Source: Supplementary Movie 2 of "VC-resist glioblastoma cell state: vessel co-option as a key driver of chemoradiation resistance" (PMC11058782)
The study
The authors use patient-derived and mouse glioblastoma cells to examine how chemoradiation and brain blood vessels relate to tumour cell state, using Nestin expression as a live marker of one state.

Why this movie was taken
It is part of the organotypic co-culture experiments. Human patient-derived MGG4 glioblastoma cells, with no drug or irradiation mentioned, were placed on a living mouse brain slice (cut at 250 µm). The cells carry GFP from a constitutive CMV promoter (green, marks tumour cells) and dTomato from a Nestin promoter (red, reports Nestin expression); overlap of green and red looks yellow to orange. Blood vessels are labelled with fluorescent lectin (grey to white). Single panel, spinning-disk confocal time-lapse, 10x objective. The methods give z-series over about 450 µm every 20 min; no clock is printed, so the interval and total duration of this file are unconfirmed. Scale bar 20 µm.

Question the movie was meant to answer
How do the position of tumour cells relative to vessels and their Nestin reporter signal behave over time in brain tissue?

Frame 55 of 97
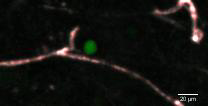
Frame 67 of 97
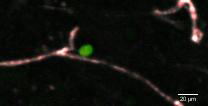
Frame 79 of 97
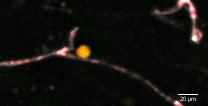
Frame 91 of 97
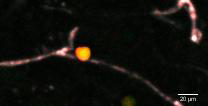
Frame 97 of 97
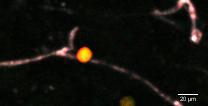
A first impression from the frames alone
Nestin reporter switches from undetectable to dominant within about 15-20 frames of settling on the capillary. Seen: dTomato is undetectable through 57 frames of approach and brief touches, appears near frame 64, is clear by 67 and matches or exceeds GFP on display by 79-80. GFP changes little over that steep phase and lectin dims slightly, which argues against a gain or depth artefact. Known: dTomato must be made and mature, so promoter activation precedes detection. Inference: a steep, switch-like activation whose start may fall around the first intermittent touches (frames 44-55) rather than at lasting contact. It fits perivascular induction, but one cell gives sequence only.

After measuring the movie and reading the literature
Tumour cell lights Nestin reporter beside a capillary
One glioblastoma cell settles beside a brain capillary and its Nestin reporter then goes from undetectable to very bright within about two hours on the paper's clock, as the paper already shows; touch is not shown to be the cause, because a second cell 25-28 µm from any clearly visible vessel also lit up soon after.

The tests that would show cause could not be run: there are no raw stacks, no set of cells aligned to vessel contact and no vessel-free slice. What can be measured partly goes against contact as the trigger.

What is seen: one human glioblastoma cell on a mouse brain slice drifts to a capillary and stays. Its projected edge is about 17 µm away at frame 1, near touching by 42 and overlapping from 57. Nestin-reporter red is absent during the approach, rises durably at frame 61, equals green at 73 and clips the display by 79-80. The rise is real: vessel and background red show no step and red/green goes from zero to 1.36, far beyond a focus change.

Three details of the first reading fail. Green does not stay level; its slope triples after frame 60 and it doubles by the end. A switch is not shown; the plateau is clipping, and linear and gently curved rises fit equally. A promoter start at frames 44-55 needs worse-fitting models; simple ones give 58-64.

Cause is untested. A second cell, at the bottom edge, turns red from frame 77, sixteen frames after the first, about 25-28 µm from clear lectin. It is a caution only: it is cut by the frame, its green rises first, and at the lowest lectin threshold the distance is 12.5 µm. In Movie 1 the one responding cell is red at frame 5, before apparent contact, while three cells on or near the same vessel stay dark through frame 24. Off-vessel cells there also stay dark, which favours proximity. The paper's conditioned media raise Nestin without contact, and untreated NesLO-sorted cells gain some NesHI without vessels. Diffusible signals and spontaneous switching are therefore each at least as good as touch.

The paper reports this event. Fig. 5I shows this very cell, green at 12 h, yellow at 13 h, orange at 14 h. Its panels match frames 1, 9 up to 89 by eye, or 7.5 min per frame, whereas Methods say 20 min. The 10-90% rise is then 1.6 h or 4.3 h; I cannot say which.

The nearest other work opened describes endothelial induction of stem-like properties in populations and live perivascular migration without a state reporter. Nothing new in kind remains: a published example, with frame-level timing and cautions added. One cell gives sequence, not cause.

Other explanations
1. Spontaneous switching or time after seeding, coinciding with contact (about 35%). For: second cell switches 9-16 frames later off-vessel; vessel-free, untreated NesLO-sorted cells go from about 5 to 10% NesHI within roughly a day (Fig. 1M) and single cells light up without vessels (Fig. 1L). Against: more NesHI with vessels than without (Fig. 5G,H); 1 of 1 red cell in Movie 1 is near a vessel.
2. Diffusible angiocrine signal rather than touch (a form of the best explanation, about 35%). For: conditioned media raise NesHI (Fig. 7A,D, Supp. Fig. 13A); the main cell was within about 17 µm of the vessel from frame 1. Against: not tested here; in Movie 1, 3 equally close cells stay dark.
3. Cell moving into focus (contributes; under 5% as sole cause). For: green rises 1.5-2-fold, and the second cell's green rises before its red. Against: R/G changes far more than green; in the second cell red is visible at green of only 14-25 above background, so a black-level offset is unlikely to hide red in the main cell at green 100.
4. Red laser or gain change near frame 64 (about 2%). Against: no step in vessel or background red; the two cells differ in onset by 16 frames.
5. Vessel signal bleeding into the cell mask: real in whole-cell means at frames 57-63, removed by the inner disc; blue inside the cell stays 20 or less.

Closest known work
Nearest: PMC11058782 (source, opened): same cell, same event, same interpretation, hourly stills. Left as new: only frame-level timing, the clipped plateau, the off-vessel second cell and the time-base mismatch; these are cautions, not a finding.
PMC6588602 (opened, passages): endothelial cells with GBM spheroids; title and abstract report IL-8-dependent induction of stem-cell properties, nestin staining used as the marker. Populations, no live reporter in what was read.
PMC13728213 (opened, passages): live slice tracking of GBM cells switching to perivascular migration; morphology, no Nestin reporter in what was read.
PMC9313491 (opened, passages): microfluidic perivascular niche; GSCs nestin-positive in all conditions, so no induction.
PMC4924994 (abstract only, not opened): ephrin-B2 and perivascular invasion.

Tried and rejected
Whole-cell red mean as onset: contaminated by vessel pixels from frame 57. Plateau as biological saturation: 17-48% of cell pixels clip at 250 or more from frame 79 and the halo keeps rising. One back-calculated promoter onset: model-dependent, 45-64. Upper-right green cell as a never-contacting control: green about 15 at frame 73, lost by 81, uninformative. dTomato maturation time from the literature: no usable value found, so a range was tried.

